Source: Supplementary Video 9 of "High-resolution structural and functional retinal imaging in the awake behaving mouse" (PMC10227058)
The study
The authors hold awake mice by an implanted headplate above a running wheel and image the retina with an adaptive optics scanning light ophthalmoscope (AOSLO), to study the eye without general anaesthesia.

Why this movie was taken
One awake mouse (C57BL/6J background) was imaged repeatedly over about 10 h, one session every 1–1.5 h; the first 4 h were light hours in its housing, the rest dark hours. A single line is scanned at 15 kHz across the same retinal venule and successive lines are stacked through time, so sideways eye movement shifts or shears the vessel's profile. Grey levels are image intensity; no fluorescent marker is described for this measurement. Top: line-scanned image, position vertical (bar 100 µm), time horizontal (0–1 s), clock time at top left. Bottom left: eye position trace (offset in µm against time). Bottom right: Fourier transform (FT) of eye velocity (power, arbitrary units, 0–500 Hz). In both plots, sessions are stacked along the exam-time axis (14:00 to 00:00), in different colours.

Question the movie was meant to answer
How does the eye move on this fine scale within one second, and how do its size and frequency content compare between sessions?

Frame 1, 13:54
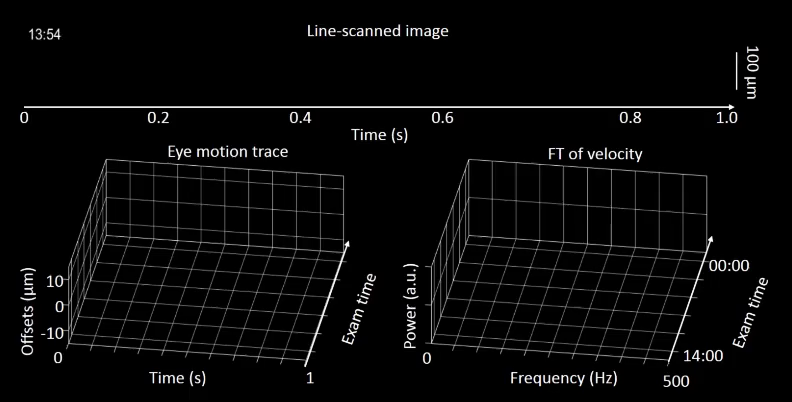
The system is the eye of an awake, head-fixed mouse, held in its orbit by extraocular muscles that brainstem motor neurons keep under constant tone. The retina and its vessels move with the globe, so a venule can serve as a landmark: over one second its position across the scan line should change mainly because the eye moves, although the vessel wall and flowing blood cells may add small changes of their own. In mice, which lack a fovea, eye movements mostly steady the retinal image against head motion, through vestibular and optokinetic reflexes. Fixing the head removes most of that vestibular drive, but running, breathing, the heartbeat and small fluctuations in muscle drive could each still move the eye, probably with different rhythms.

A line every 67 µs can resolve motion well beyond the 500 Hz plotted, though only its component along the line. The sessions run from light into dark hours, when mice are normally more active, so they can test whether this motion changes with time of day or simply varies from session to session.

At 13:54, in the light hours, the eye's state is still unknown: no venule profile, offset trace or velocity spectrum has been drawn. The offset axis, marked at ±10 µm, only indicates the range expected.

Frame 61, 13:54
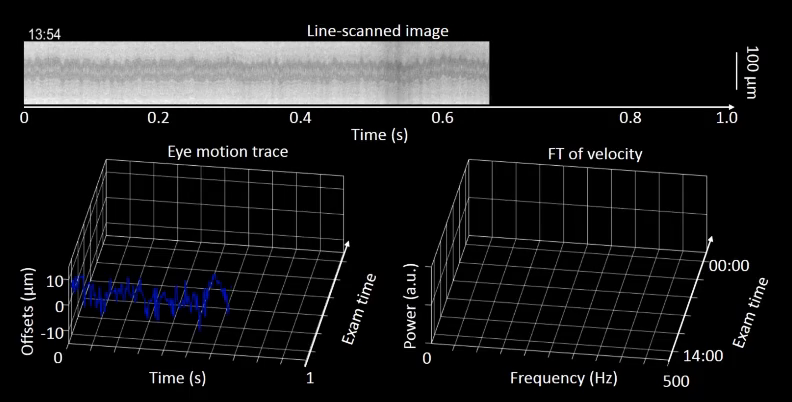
The awake eye is never quite still: it trembles by several micrometres while holding its overall gaze. Over about 0.65 s both edges of the venule wobble together, so whole-retina motion explains this better than pulsing of the vessel wall. Successive swings are mostly 10–20 ms apart, some 50–100 per second, far too fast for heartbeat or breathing cycles; uneven firing of extraocular motor units, or body vibration passed to the globe, are likelier sources, though these frames cannot separate them.

Near 0.54 s the eye makes a brief excursion of about 10 µm, then drifts the other way to a peak around 0.6 s and begins to return. This could be a slow postural or respiratory shift. Venule and tissue dim together from about 0.51 to 0.55 s, perhaps from defocus or tear-film change, not a vascular event.

At about 30 µm per degree in mouse retina, 10 µm is roughly a third of a degree, far below the roughly 10° saccades of head-fixed mice (PMC8747496), and none appears. The spectrum is still undrawn.

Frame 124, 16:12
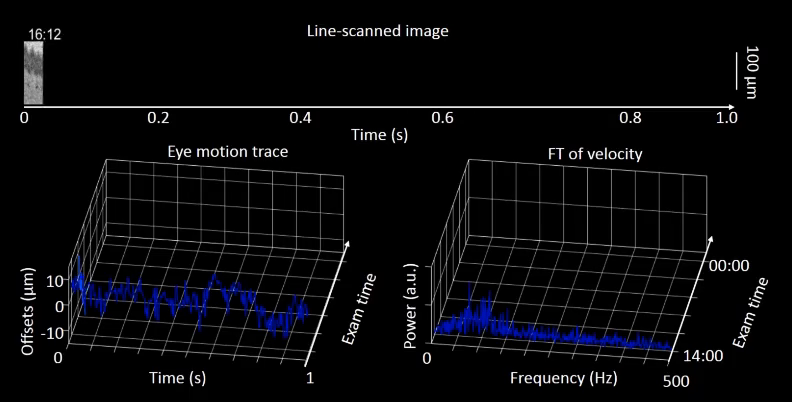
The eye finishes the 13:54 second by drifting back past its starting position, from the peak near 0.6 s to a trough around 0.85–0.9 s, then partly recovers. This swing of roughly 15 µm is about half a degree, with tremor riding on it throughout. Its pace would fit breathing or a slow change in muscle tone, but one cycle cannot settle which.

The velocity spectrum shows that the tremor has a preferred band: power clusters at roughly 60–130 Hz, then falls to a low tail. Velocity also emphasises fast motion, so the slow drift hardly registers. Human ocular tremor occupies a similar range, 50–100 Hz (PMC6750810), and is thought to arise from brainstem drive to the eye muscles (PMC13278424), but it measures only arcseconds to about an arcminute. Swings of several micrometres here are several arcminutes or more, so the analogy is loose, and mechanical resonance of globe or head mount remains possible.

At 16:12, still in light hours, the venule's edges zigzag more steeply and the eye appears to swing further, but some 25 ms is too little to compare sessions.

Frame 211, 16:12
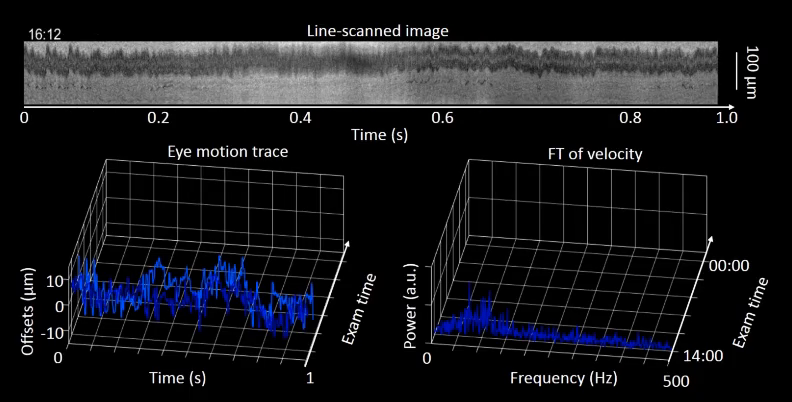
The eye slides fast at the start of the 16:12 second, by roughly 20 µm within about 30 ms, with ripples near 10 ms apart on the way. The repetition that follows is not eye motion: the line scan holds this same 32 ms stretch three times over, down to its speckle and the dark spots beside the venule, and then the next stretch twice. The sharp returns near 0.03 and 0.06 s are therefore joins in the recording, and the first 0.16 s contains only about 0.06 s of independent motion, too little to show a burst dying away. A surge in extraocular drive or a body jolt could cause the single slide.

After that, finer tremor rides on a slow drift that peaks near 0.33 s and, more strongly, around 0.6–0.7 s, sinks by about 0.78 s and rises slightly near 0.84 s. Peaks about 0.25–0.3 s apart suggest a rhythm of 3–4 Hz. That fits breathing, marked at 240 breaths per minute in another awake recording of this study (Supplementary Video 8), though stepping on the wheel could be similar. The venule blurs over about 0.3–0.55 s, probably from defocus or tear-film change, making the first hump less certain.

No large saccade appears, and the 16:12 spectrum is still undrawn.

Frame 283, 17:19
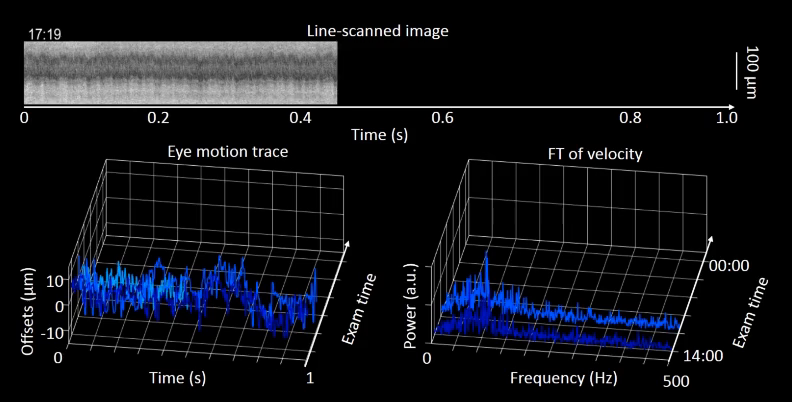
The eye keeps its fast tremor rhythm from one session to the next, even though its slower motion differs. The completed 16:12 velocity spectrum again concentrates power around 60–130 Hz, now with one narrow peak near 95–100 Hz that stands somewhat above anything at 13:54. It matches the roughly 10 ms ripples seen in that second, although the repeated opening stretch may exaggerate its height. A shared band suggests a stable source, either in the firing of the extraocular muscles' motor units or in a resonance of the globe or headplate; two sessions cannot tell these apart.

At 17:19, still in light hours, the eye holds steadier. Over 0.45 s the venule stays nearly level, with fine, fast jitter of several micrometres but little slow drift. A 3–4 Hz swing should have completed at least one cycle by now, so the breathing- or stepping-like rhythm suggested at 16:12 is either intermittent or weaker here. The mouse may simply be quieter, although its behaviour is not shown. The 17:19 spectrum is still undrawn.

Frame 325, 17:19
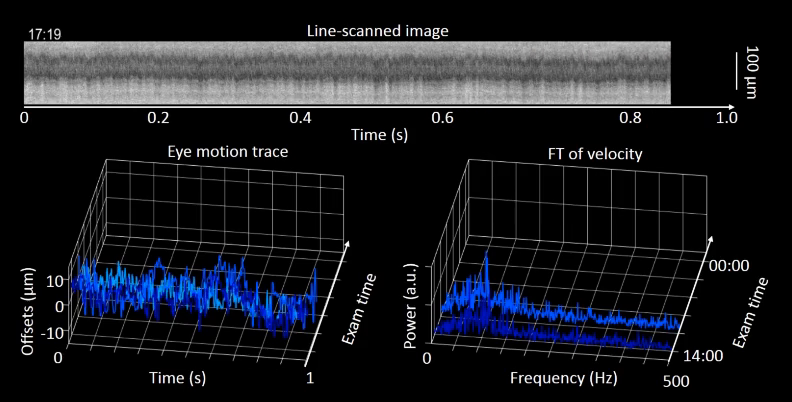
The eye drifts only gently through the rest of the 17:19 second while its fine tremor continues without a break. From 0.45 s to just over 0.9 s both venule edges keep jittering together by several micrometres, with no burst or saccade. The eye sags slowly by roughly 8 µm, about a quarter of a degree, to a shallow trough near 0.8 s, then begins to return.

This single slow sag still contrasts with the earlier sessions. A 3–4 Hz rhythm would have completed about three cycles, yet none stands out. Since the mouse must still be breathing, ordinary breaths evidently need not move the eye this far along the scan line. The swings at 16:12 therefore more likely came from stepping, postural change or varying muscle drive, although shallower breathing now could also explain the difference.

Tremor thus persists with little slow movement, as expected if tonic extraocular motor-unit firing sustains it. Steady vibration of the mount could do the same. The 17:19 spectrum is still undrawn.

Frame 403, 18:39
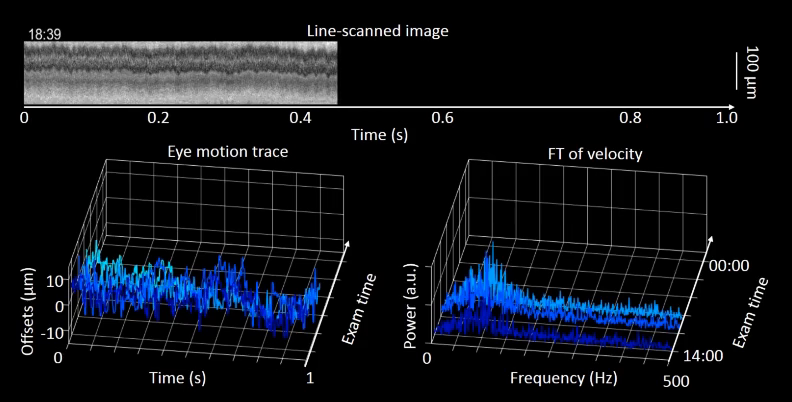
The eye's fast tremor proves largely independent of how far gaze wanders. The 17:19 second ended by recovering its shallow sag and had no rapid slow swings, yet its completed velocity spectrum again crowds into about 60–130 Hz, with a peak near 100 Hz about as tall as that at 16:12. Three light-hour sessions now share this band, which strengthens the case for a persistent source and argues against bouts of movement such as stepping. Motor-unit firing and mechanical resonance both remain possible.

At 18:39, probably the first dark-hours session, the same fine jitter continues while the eye wanders by roughly 10–12 µm, falling a little between 0.1 and 0.2 s and further between 0.35 and 0.45 s. This is comparable with the sag at 17:19 and smaller than the swings at 16:12, with no saccade, so entering the active phase has not obviously unsettled the eye. The venule now shows a paler core between darker margins, probably from a change in focus or alignment. The 18:39 spectrum is still undrawn.

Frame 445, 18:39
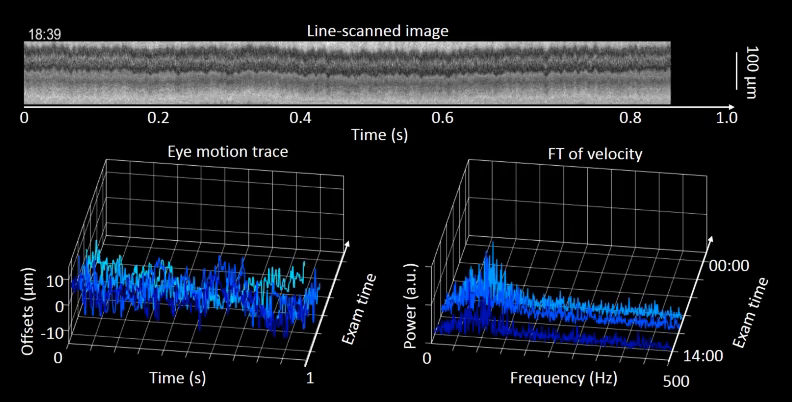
The eye wanders slowly, then makes one sharp jerk at 18:39. Its position sits in a shallow trough from about 0.45 to 0.6 s, then recovers by about 0.9 s. The shift is roughly 12 µm, over a third of a degree. This extends the wander seen in the first half and looks too slow for a regular 3–4 Hz rhythm, so a gradual change in muscle tone or posture is more likely.

Near 0.74 s the eye jerks sideways by about 10 µm and immediately returns. A few smaller teeth roughly 15 ms apart follow over about 0.1 s before it settles into the usual fine tremor. The venule edges and the tissue beside them shift together, so the globe moved rather than the vessel wall pulsing. The immediate return argues against a saccade, which would leave gaze displaced. A short twitch of muscle drive, or a body jolt that made the globe ring, could explain it.

The 18:39 spectrum remains undrawn.

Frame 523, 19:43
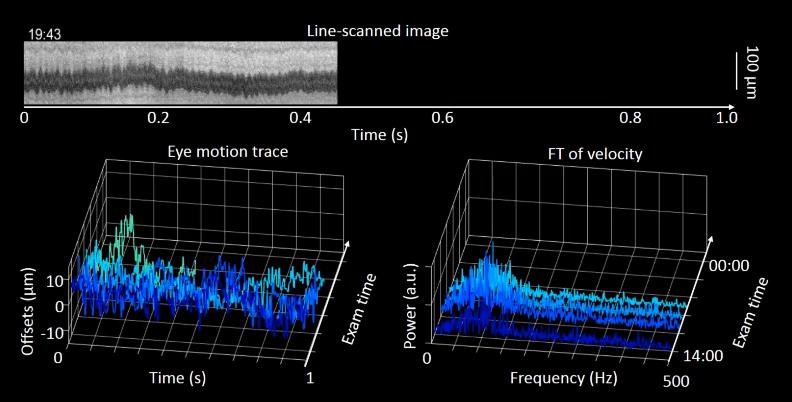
The eye now makes its largest slow swing so far while trembling at much the same rhythm. At 19:43, probably in dark hours, the venule shifts to a peak near 0.17 s, falls back quickly by about 0.22 s, sinks to a trough around 0.32–0.35 s, then partly recovers. The swing is roughly 20–25 µm, under one degree and too gradual for a typical mouse saccade. Peak to trough takes about 0.16 s, close to the 3 Hz pace suspected at 16:12, so breathing, stepping or changing muscle drive could underlie it; one cycle cannot decide. Teeth about 10 ms apart ride throughout and look tallest on the approach to the peak, so the two motions may share a trigger.

The completed 18:39 velocity spectrum again fills about 60–130 Hz, without an obvious separate peak from that session's brief burst. A fourth session in this band, probably the first in dark hours, suggests that the tremor does not depend on light phase. The 19:43 spectrum is still undrawn.

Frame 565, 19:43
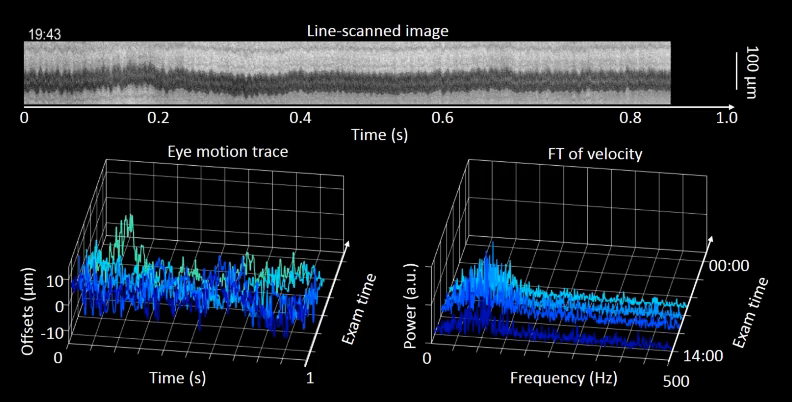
The eye quiets after its large swing, then makes a second, smaller excursion. It lies in a shallow trough around 0.5 s, climbs gradually by roughly 10 µm to a peak near 0.68 s, and drops back within about 0.03 s. It then stays close to that level until a little past 0.9 s. Both venule edges move together, so this is again globe motion rather than vessel pulsing.

The second hump repeats the slow rise and quicker fall of the first at perhaps half its size, about 0.5 s later. Very small rises also stand near 0.42 and 0.88 s, so the four lie 0.22–0.26 s apart. That is close to the 4 Hz breathing rate marked in another awake recording of this study (Supplementary Video 8), and breathing is a fair candidate for pacing them. Their sizes are very unequal, however, so steps or isolated surges of muscle tone that build and then release still fit the two main humps.

The fine tremor continues through both the hump and the level stretches, supporting a separate source from the slow motion. The 19:43 spectrum is still undrawn.

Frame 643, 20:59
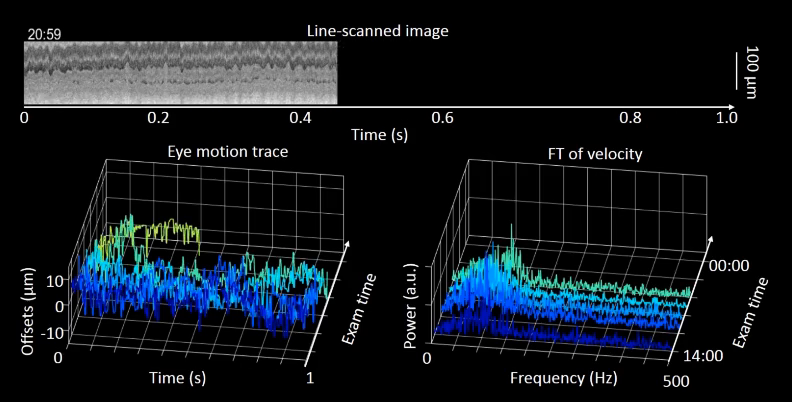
The eye's fast tremor keeps its band even through the largest slow swing. The completed 19:43 velocity spectrum again fills the usual range, with a narrow peak near 120–125 Hz about as tall as the lower-frequency peaks at 16:12 and 17:19, and the slow swings add little to it. Five sessions, probably two in dark hours, now point to a persistent source, though neural drive and resonance remain unseparated.

At 20:59, probably also in dark hours, the eye opens with coarse teeth roughly 20–25 ms apart and drifts by about 10–12 µm over 0.15–0.2 s. It climbs a little further to a broad crest near 0.33 s, some 15 µm from where it began, then falls back by roughly 8 µm by 0.45 s. Isolated sharp excursions of 10 µm or more stand out near 0.15, 0.20 and 0.22 s, each returning at once. One slow hump of this kind fits a change in muscle tone or posture.

A thin row of dark spots appears beside the venule, clearest between about 0.15 and 0.35 s; similar spots flickered there at 16:12. It could be blood cells passing through a capillary, or a small structure that motion carries in and out of the scan line. The 20:59 spectrum is still undrawn.

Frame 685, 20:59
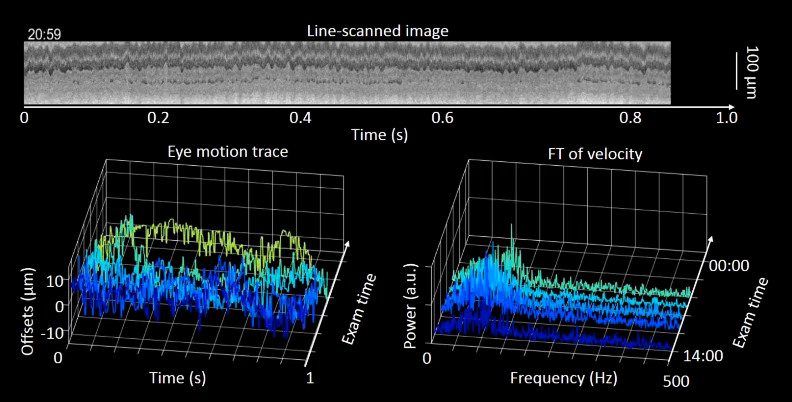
The eye lets its position sag slowly at 20:59, then flicks back. After the level stretch it sinks by roughly 10 µm between about 0.45 and 0.75 s, with fine tremor riding throughout. Near 0.79 s it steps back by perhaps 10–15 µm within 10–20 ms, then declines again by about 0.92 s. The venule and neighbouring tissue step together, so the globe moved. Slow drift followed by a quick reset resembles a very small saccade or corrective flick, but the early return could equally mean a brief muscle twitch or body jolt. This is the reverse of 19:43, where rises were slow and falls quick.

The spot row beside the venule fades from about 0.55 s and reappears exactly at the step. Eye motion therefore probably carries that structure off the scan line and back, implying some movement across the line too. Pulsed capillary flow now seems less likely to explain its disappearance, though the structure may still be a capillary. The spectrum is still undrawn.

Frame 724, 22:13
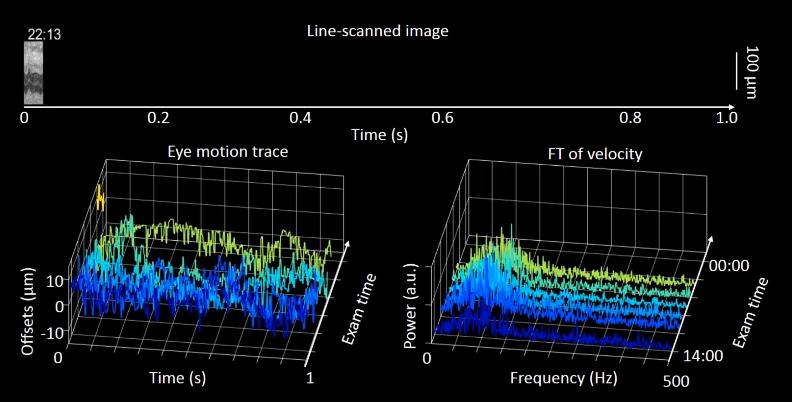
The eye's tremor at 20:59 spreads over more frequencies while staying in its usual region. The completed velocity spectrum has power from roughly 40 to 150 Hz, with its tallest peak near 100 Hz and another near 40–45 Hz. The lower peak fits that session's opening teeth, about 20–25 ms apart, so bouts of coarser motion may add slower components to the ongoing tremor. A sharply tuned, fixed resonance explains this breadth less easily than irregular motor-unit firing, but a damped globe shaken by different forces could also do it.

At the end of 20:59 the eye recovers part of its decline, and the spot row stays in view. This up-and-down movement weakens the corrective-saccade reading.

At 22:13, probably in dark hours, about 25 ms shows a swing of roughly 10 µm at an unusually high offset. That could be a real excursion or a different reference position; more of the second is needed.

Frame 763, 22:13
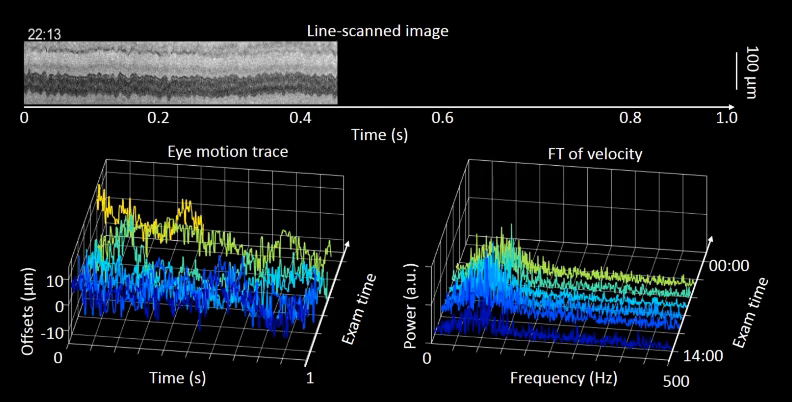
The eye moves on two scales again at 22:13: coarse jerks early, then a slow swing carrying a finer tremor. Over the first 0.2 s the venule edges show teeth roughly 20 ms apart while the eye settles by about 10 µm, with a partial rebound near 0.1–0.15 s. A brief sharp jolt follows near 0.21 s. The eye then stays low until about 0.3 s, rises by some 10 µm to a peak around 0.35–0.4 s, and has mostly returned by 0.45 s. The high opening offset was thus probably a real excursion, not just a different reference position.

A thin dark structure alongside, perhaps a capillary, broadly follows the venule, so the globe moved. Early coarse teeth were also seen at 20:59, so such bouts recur; surges of extraocular drive or body jolts both fit. The rebound and later peak are about 0.25 s apart, too few cycles to call breathing or stepping. The spectrum is undrawn.

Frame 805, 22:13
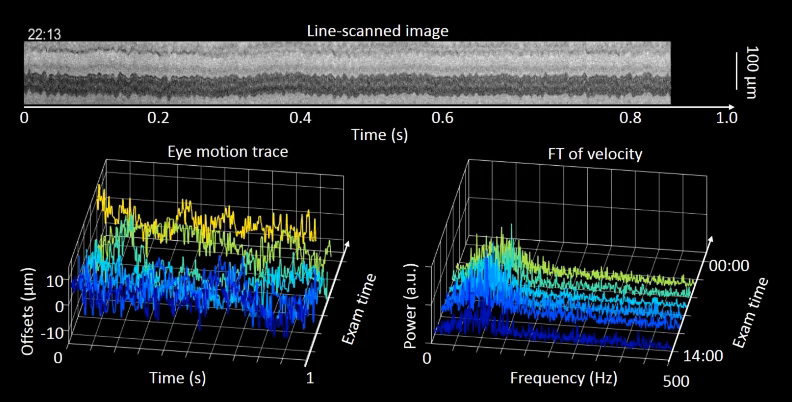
The eye settles into nearly level fixation at 22:13, then its motion becomes coarser again. After the peak at 0.35–0.4 s, the offset trace makes only a smaller hump near 0.55 s, and the venule then stays roughly level to just past 0.9 s. The slow swing therefore dies away instead of continuing at its earlier size. Its unequal peaks, only about 0.2 s apart, fit a fading surge of muscle tone or a postural adjustment better than a steady breath-by-breath rhythm.

Fine tremor, with ripples near 10 ms apart, persists throughout. From about 0.74 s, sharper excursions of up to roughly 10 µm join it, several 25–40 ms apart, each returning at once. They could be brief twitches of extraocular drive or small body jolts. The venule's two edges do not show them equally clearly, so blood or wall contrast may contribute to some. Their late appearance means coarse bouts are not confined to a recording's opening. The spectrum is still undrawn.

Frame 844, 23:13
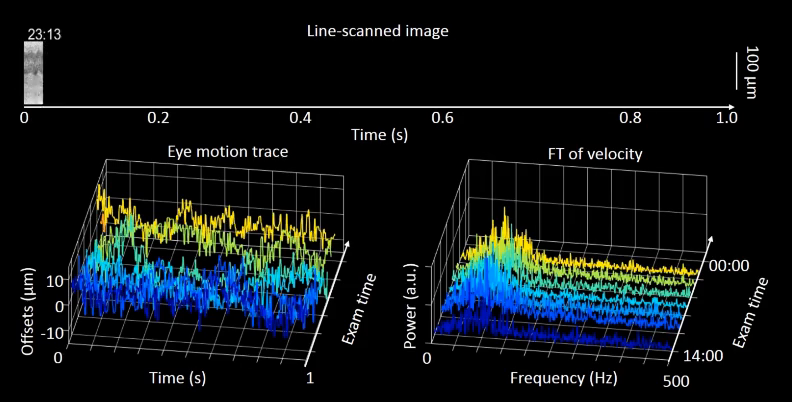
The eye ends the 22:13 second close to level, still trembling, and its velocity spectrum keeps the familiar band. Power again rises around 60–130 Hz, with a narrow peak near 100 Hz of broadly similar height to the stronger earlier peaks and a shoulder reaching about 150–160 Hz. The late jolts, several 25–40 ms apart, leave no clear separate peak near 25–40 Hz. They are probably too irregular and brief to form a rhythm, and their quick returns may help fill the shoulder instead.

Seven sessions now share this band across light and probable dark hours. The 13:54 spectrum is drawn lowest, but the venule in that line scan shakes about as much as in the others, so this difference does not securely show lower muscle drive or arousal then. Persistent motor-unit firing remains plausible, but so does a resonance excited by varying forces.

At 23:13, about 25 ms shows the venule zigzagging finely. Its new place on the scan line probably reflects realignment between sessions, and this is too little to judge drift.

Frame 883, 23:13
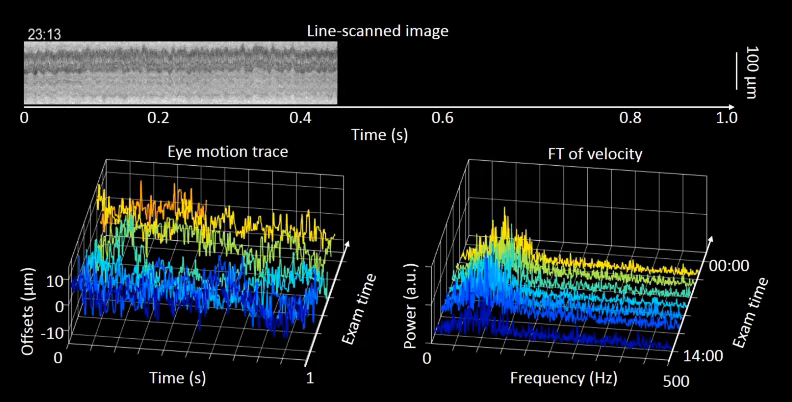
The eye holds its gaze fairly steady at 23:13, deep in the probable dark hours, while its fine tremor continues. Over 0.45 s the venule's edges jitter by several micrometres while its position creeps by only about 5 µm. There is no run of coarse teeth at the opening like those at 20:59 and 22:13. This beginning most resembles the light-hour steadiness of 17:19, so slow wander seems to vary from session to session rather than follow the dark phase.

Near 0.17 s the eye makes an isolated jerk of roughly 10 µm and returns at once; both venule edges move together, so the globe twitched. Around 0.31–0.38 s it stays slightly raised while a few coarser teeth pass, and it has largely returned by 0.45 s. Brief rises in extraocular muscle drive or slight body movements could do this. The spectrum is still undrawn.

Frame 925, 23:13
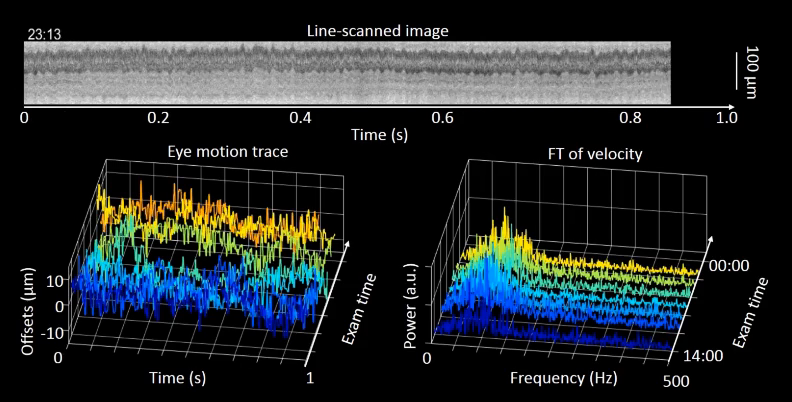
The eye lets its position sag slightly, then recovers, while fine tremor continues without a break. From about 0.5 s the venule sinks by roughly 8 µm to a shallow trough lasting from about 0.65 to 0.8 s, and it has come part of the way back by about 0.9 s. Faint streaks in the tissue alongside, possibly nerve-fibre bundles, follow the same gentle bend, so the globe moved. This slow sag, under a third of a degree, would fit a small change in extraocular muscle tone or posture; one shallow dip is too little to call breathing.

Near 0.81 s the eye jerks quickly by 10 µm or more, first one way and then the other, and comes straight back. Both venule edges move together. As at 0.17 s, a brief muscle twitch or body jolt would fit. No saccade appears, and this late dark-hours second is about as steady overall as 17:19.

The venule's margin on the streaked side darkens from about 0.5 s to 0.75 s without clearly widening. A slight shift in focus or alignment probably explains this, although a change in the blood-cell stream along that wall is possible. The spectrum is still undrawn.

